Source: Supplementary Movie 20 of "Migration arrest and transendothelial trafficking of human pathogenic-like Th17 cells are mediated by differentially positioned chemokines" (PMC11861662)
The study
The authors sort CD4+ T cells from the blood of healthy donors by their surface chemokine receptors CCR6 and CCR2, perfuse them over monolayers of cytokine-activated human umbilical vein endothelial cells (HUVECs) in flow chambers, and test how blocking individual chemokine receptors changes their behaviour.

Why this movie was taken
It is the untreated control for an experiment with AMG 487, an antagonist of the chemokine receptor CXCR3. The T cells are the memory subgroup negative for both CCR6 and CCR2; no antagonist is given. The HUVECs were pretreated with TNF-α plus IFN-γ. Single panel, greyscale differential interference contrast (DIC), 20x objective, no fluorescent marker. The protocol is 4 min at a shear stress of 0.75 dyne/cm2, then 16 min at 3 dyne/cm2. The printed clock runs from 0 to about 20 min; the 99 frames of this file are therefore about 12 s apart on average. Scale bar 50 µm.

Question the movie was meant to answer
How do these T cells interact with the activated endothelial monolayer under flow when CXCR3 is not blocked?

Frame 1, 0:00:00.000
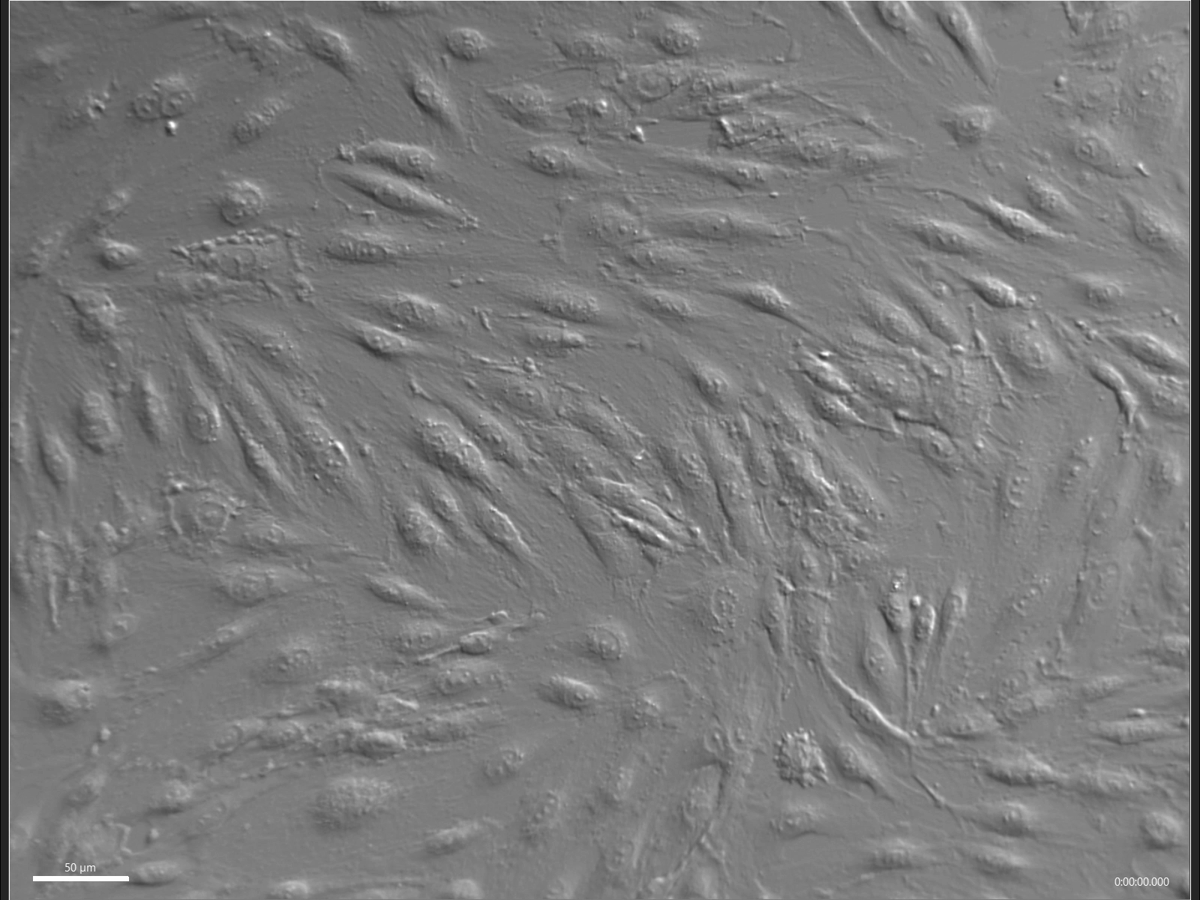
The endothelial monolayer is ready but still essentially without T cells, so this frame is the baseline for recruitment. TNF-α is known to make HUVECs display E-selectin, VCAM-1 and ICAM-1, and together with IFN-γ it strongly induces the CXCR3 ligands CXCL9, CXCL10 and CXCL11, which can be held on the endothelial surface. In other flow work, T cells tether and roll on selectins or VCAM-1. Chemokine signalling through Gαi then activates the integrins LFA-1 and VLA-4, and the cells arrest, flatten, crawl and may pass between or through endothelial cells. CCR6/CCR2-negative memory cells lack two chemokine receptors that could drive these later steps, so the experiment asks how far they get with CXCR3 free to signal. The low shear favours capture, and the fourfold rise then tests how firmly they hold.

The HUVECs cover the field as a largely continuous sheet of flat cells with raised nuclei and prominent nucleoli. Many are spindle-shaped and align only in local swirls, which fits cytokine remodelling, though no untreated sheet is shown. One rounded, heavily blebbed cell is probably a dying endothelial cell. No cell is clearly a lymphocyte; the few small refractile bodies are more likely debris. DIC shows none of the adhesion molecules or chemokines, so activation is inferred from the pretreatment.

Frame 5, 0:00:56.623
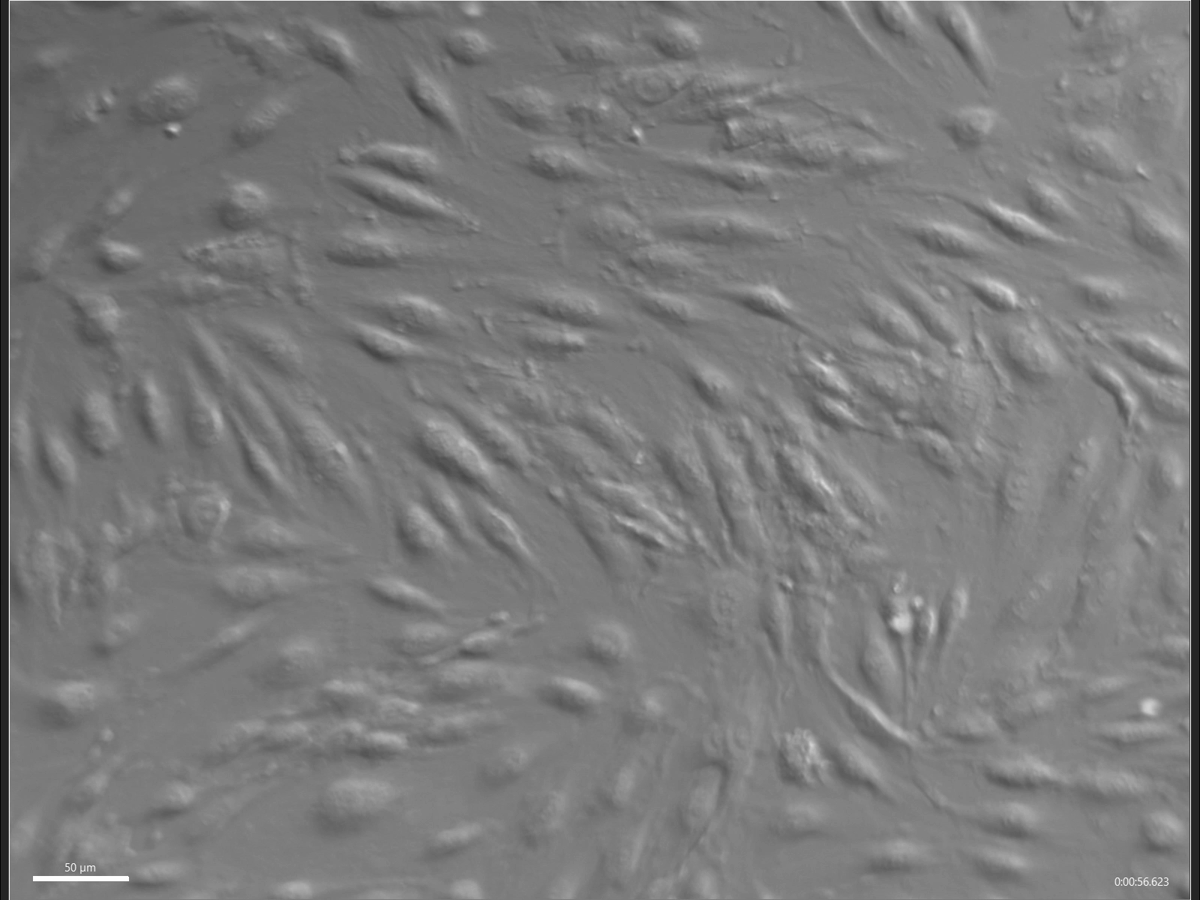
The first T cells are now reaching the endothelium, but none has shown that it can stay. Round, bright bodies about 8-10 µm across, the size of lymphocytes, appear singly over the monolayer, and those seen earlier in this minute are gone by the next frame, about 14 s later. At low shear, a cell drifting freely near the wall should cross this field in a few seconds. These visits could therefore be unattached passage or brief selectin or VCAM-1 tethers, and this sampling cannot separate the two.

At 0:56 one such cell sits beside a cluster of upright spindle-shaped HUVECs and another lies near the downstream or upstream margin; each is seen only once, so arrest is unproven. Both are still round, with no flattening or leading edge that would suggest chemokine-triggered integrin adhesion. The HUVECs keep their positions and outlines, and their lost nucleolar detail reflects a focus shift.

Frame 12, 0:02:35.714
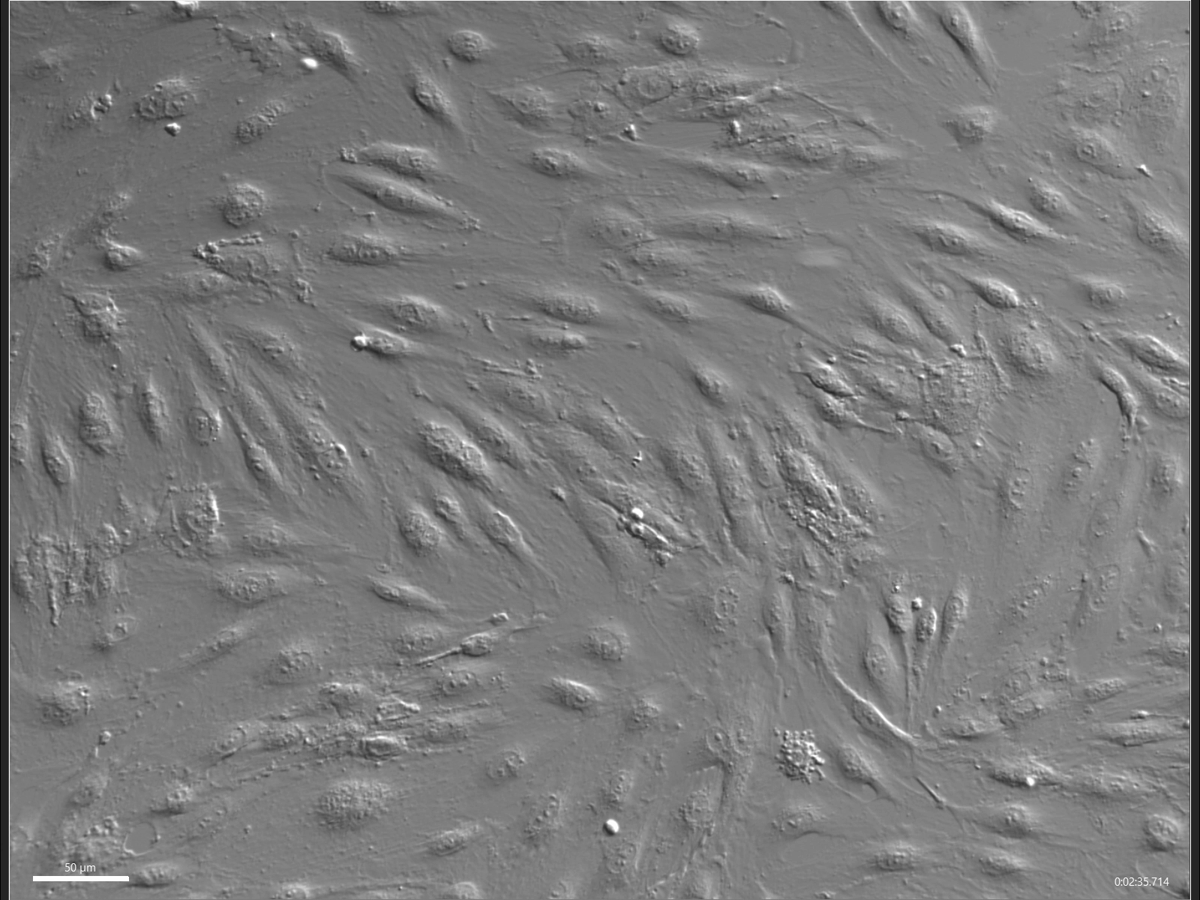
The endothelium is now capturing T cells, and a small minority are starting to hold while shear is still low. Arrivals rose from one or two per sample to about five at 1:25 and a dozen near 1:53. Most had left or moved on within about 15 s, including several over the central HUVECs, so capture is mostly brief. The cell beside the spindle-shaped HUVECs at 0:56 has also gone.

One T cell at the tip of an elongated HUVEC has stayed for almost 30 s. Another on a ragged central HUVEC has shifted only about 10-15 µm in roughly 40 s, far slower than free flow. A third, on the HUVECs toward the lower right, has kept its place since the previous sample. These are adhesive contacts. Probably selectin or VCAM-1 bonds slow the cells, and integrins then secure some of them, perhaps triggered by CXCR3 ligands; this control alone cannot assign the signal. The slow shift could be late rolling or early crawling. Neither of the two longer-held cells has clearly flattened, and none is seen crossing the monolayer. Other round cells here are new arrivals, and faint streaks are cells still carried by flow.

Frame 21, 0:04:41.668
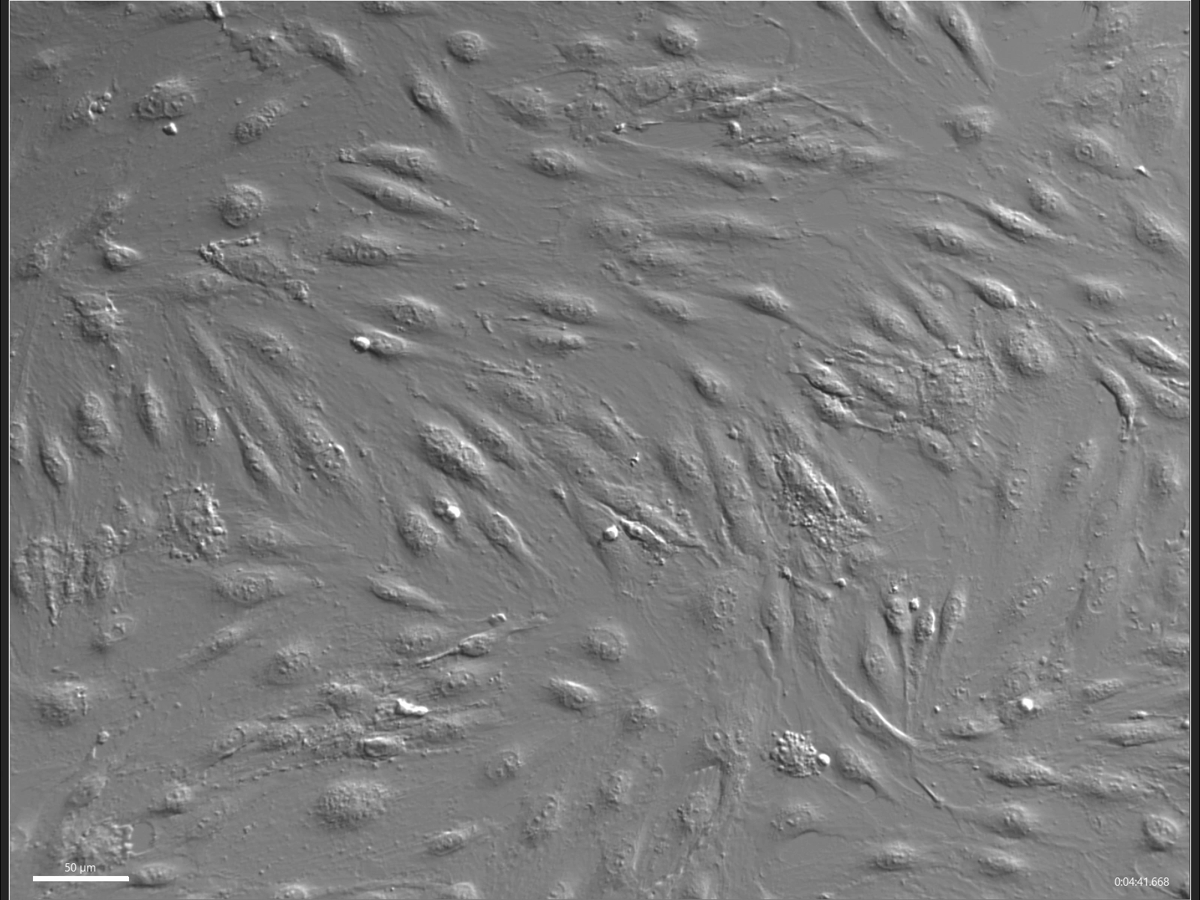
The rise in shear, due at 4:00, is now sorting firmly arrested T cells from weakly held ones. About twenty T cells were in view at 4:00, some still carried by flow, but only seven at 4:14. Earlier visitors also left this fast at low shear, yet four T cells that had held for about 30 s to over two minutes disappeared at the same step, including the first one on the ragged central HUVEC. Higher drag is therefore the likely cause of their loss.

Five T cells withstood it: the one at the tip of the elongated HUVEC, a second arrival on the ragged HUVEC, one that settled on the lower-right HUVECs at about 3:46, and two neighbours in the lower-left HUVECs. This pair now forms one elongated, irregular body, probably spreading or crawling against each other. That shape change fits active integrins and actin remodelling, possibly triggered by CXCR3, which this control cannot prove. The arrested cells are still bright, so they remain largely on the surface; no crossing is visible.

Two other round T cells move stepwise in the same direction at roughly 1-3 µm/s, one of them now beside the heavily blebbed HUVEC. They probably roll on selectins or VCAM-1 without arresting, and their shared heading marks downstream.

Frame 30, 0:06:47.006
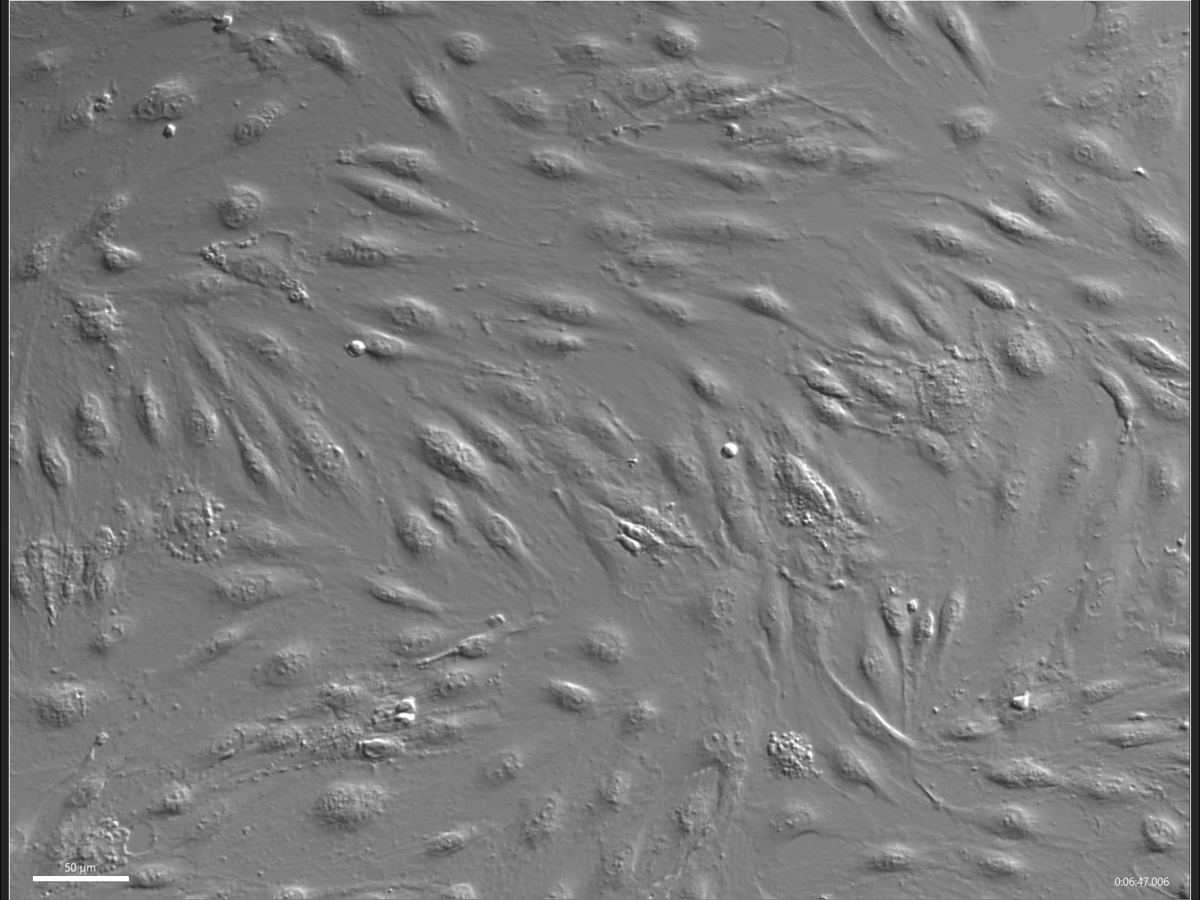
With shear now due at its higher level, the arrested T cells are holding and some are remodelling, while others still appear to roll. The T cell on the ragged central HUVEC changed most: within about a minute its round body flattened, drew out a tapered end and lost its bright profile among the HUVEC folds, where lobes remain. This fits integrin-anchored spreading and crawling, perhaps the start of diapedesis, but a cell flattened on top could look the same, so crossing is unproven.

The cell in the lower right has also turned from round to irregular, and the lower-left pair has become more compact, with two bodies visible again. The cell at the elongated HUVEC's tip remains round after more than four minutes, so firm arrest need not lead promptly to spreading.

Round cells appear to shift stepwise in one shared direction, at up to about 5 µm/s if successive sightings are the same cell. That suggests rolling on selectins or VCAM-1 without sufficient integrin activation to stop.

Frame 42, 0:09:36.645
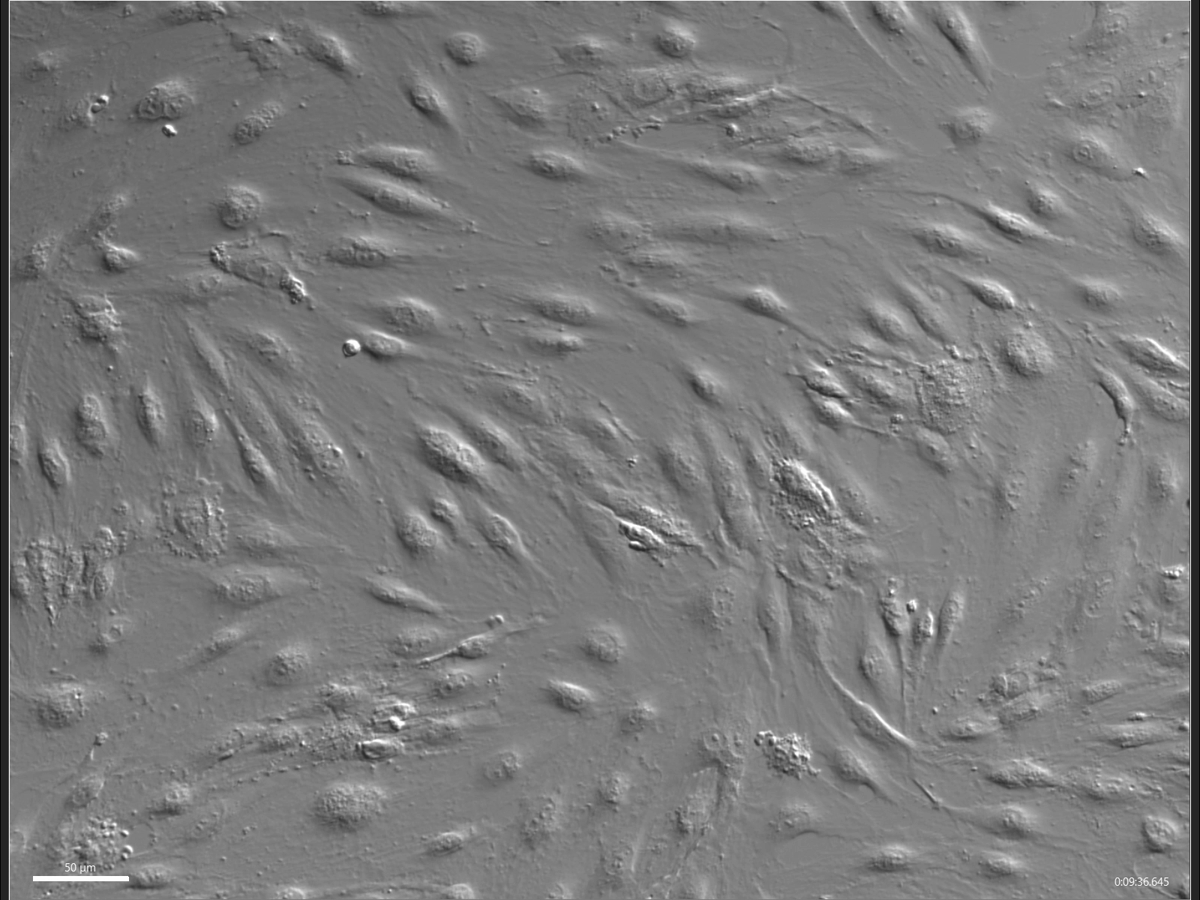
The strongest candidate for diapedesis so far has appeared, with a second behind it. The bright body of the lower-right T cell shrank from about 37 to 6 µm² between 6:47 and 7:43 while a broad, low-relief patch grew beside it, and by 8:11 only the patch remained, still shifting shape. Detachment does not explain this stepwise transfer. The T cell has probably moved beneath the endothelium and spread there, driven by integrins and actin. In other DIC work, T cells that crossed flattened and crawled slowly below the endothelium [PMC5810271], but extreme flattening on top is not excluded without a junction or depth marker.

The upper cell of the lower-left pair was still round at 8:40, but by 9:08 it had become a wider, granular patch with a bright rim, a similar change. Its lower neighbour stays bright. The T cell on the ragged central HUVEC has narrowed to a thin, bright oval lying along that cell's edge, as if starting to slip under it. The cell at the elongated HUVEC's tip remains round and bright after about seven minutes, shifted by only 2-3 µm, so it holds without advancing.

The passing round cells disappear after about 7:30, which fits poor new capture at high shear or a depleted supply.

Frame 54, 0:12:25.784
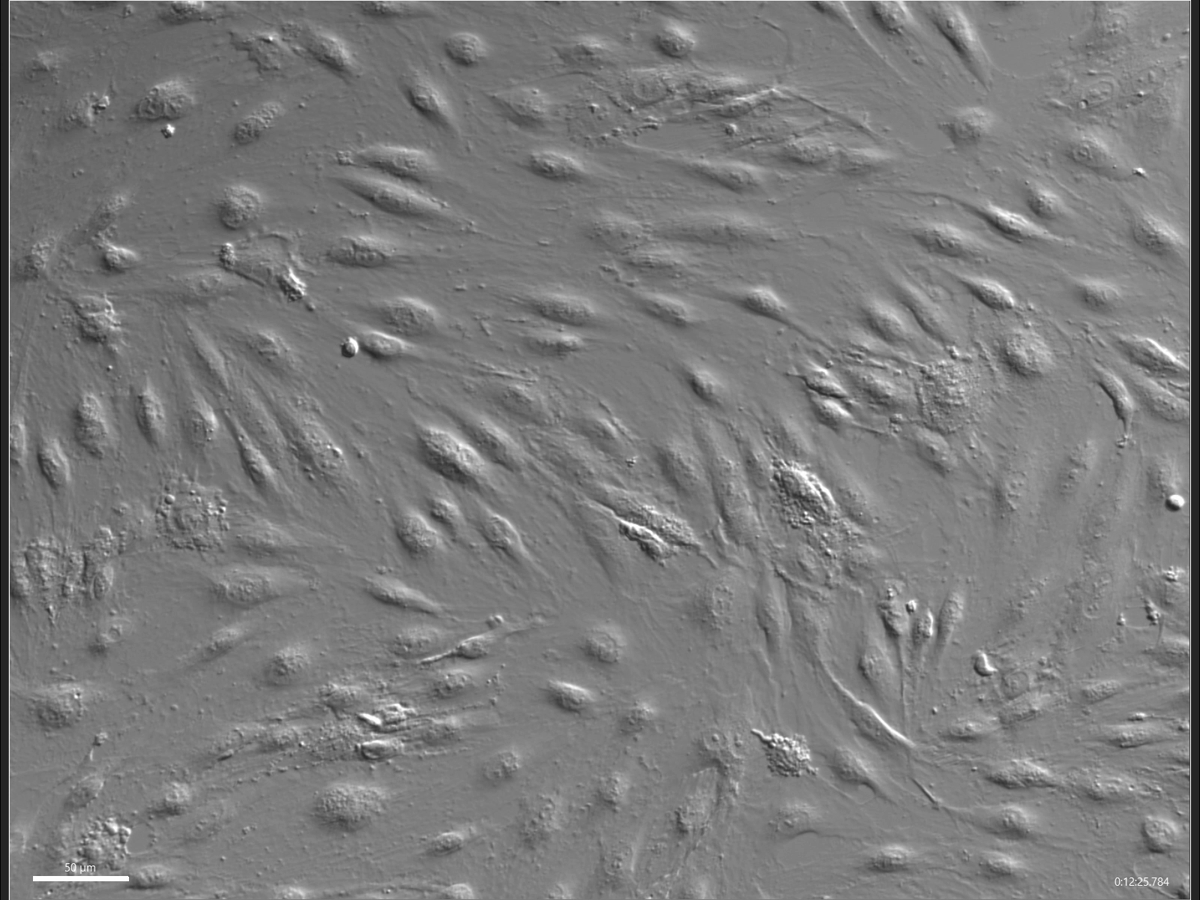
The best candidate for diapedesis has probably not left the luminal side for good. The lower-right T cell, reduced to a low-relief patch at 9:36, regains relief at one edge by about 10:05. By about 11:00 it is a compact, bright, lobed body, and it then creeps away from the patch. From 9:36 to now its leading part has moved roughly 10-15 µm, a few µm per minute, which fits actin-driven crawling on integrins. My reading at 9:36 that it had probably moved beneath the endothelium is therefore weakened: it may have flattened on top throughout, or probed below and withdrawn.

Two other T cells now look more likely to be below. The thin oval at the edge of the ragged HUVEC shrank and was lost by about 10:47; it probably slid under that cell's margin, though a fold could hide it. The upper cell of the lower-left pair has stayed a low, granular patch since 9:08. Its lower neighbour, still bright, stretched into a rod and is crawling away past it.

The cell at the elongated HUVEC's tip still holds its place after about ten minutes, though it began to lose its round outline by about 11:00. A round T cell edges in from the right margin, about 11 µm since 9:36, far too slowly for free flow or the earlier rolling. Adhesion thus withstands high shear, while passage below remains unproven.

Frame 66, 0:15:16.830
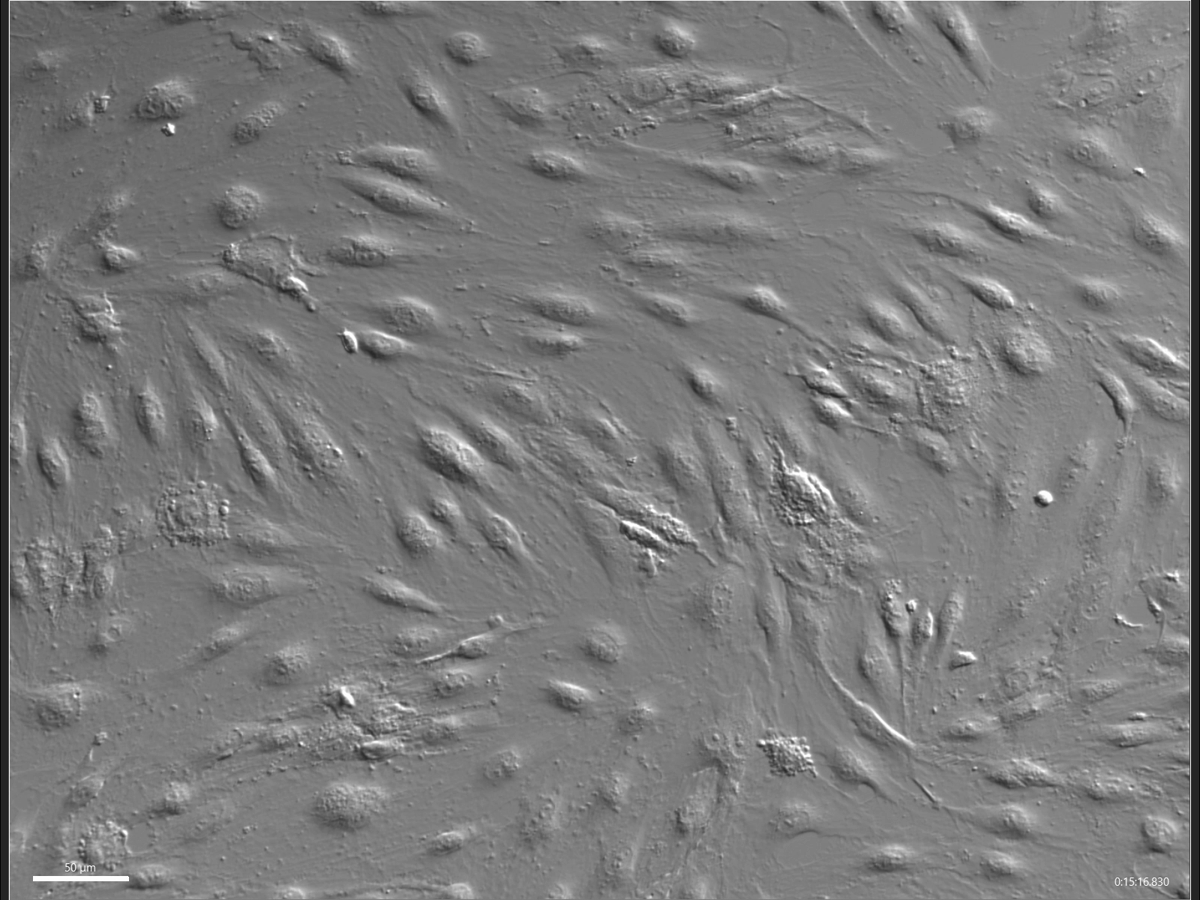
The T cells now differ in how they move: some crawl by changing shape, while the newest probably rolled and is slowing. The round cell from the right margin travelled about 70 µm in under three minutes, in uneven steps averaging 25 µm/min, and stayed round. That suggests rolling on selectin or VCAM-1 bonds. Over the last 40 s it slowed to about 6 µm/min, so integrin bonds may be taking hold.

The lower-right T cell instead flattened, regained relief and drew into a wedge while advancing about 10 µm. The lower cell of the lower-left pair shortened from its stretched form and moved about 20 µm. Such polarity with shape change fits actin-driven crawling. The T cell at the elongated HUVEC's tip has narrowed in place and put out small processes, so its arrest was delayed rather than inert.

The upper cell of the lower-left pair has stayed low for about six minutes. Its granular patch shifts, lost its bright rim at about 14:30 and now sends a lobe toward the next HUVEC. This is the behaviour expected of a T cell crawling beneath the endothelium, and makes it the best candidate for diapedesis so far. A low, flat lobe has also emerged from the edge of the ragged HUVEC where the T cell was lost, probably the same cell advancing. Without a depth or junction marker neither crossing is proven, and CXCR3's contribution needs the blocked comparison.

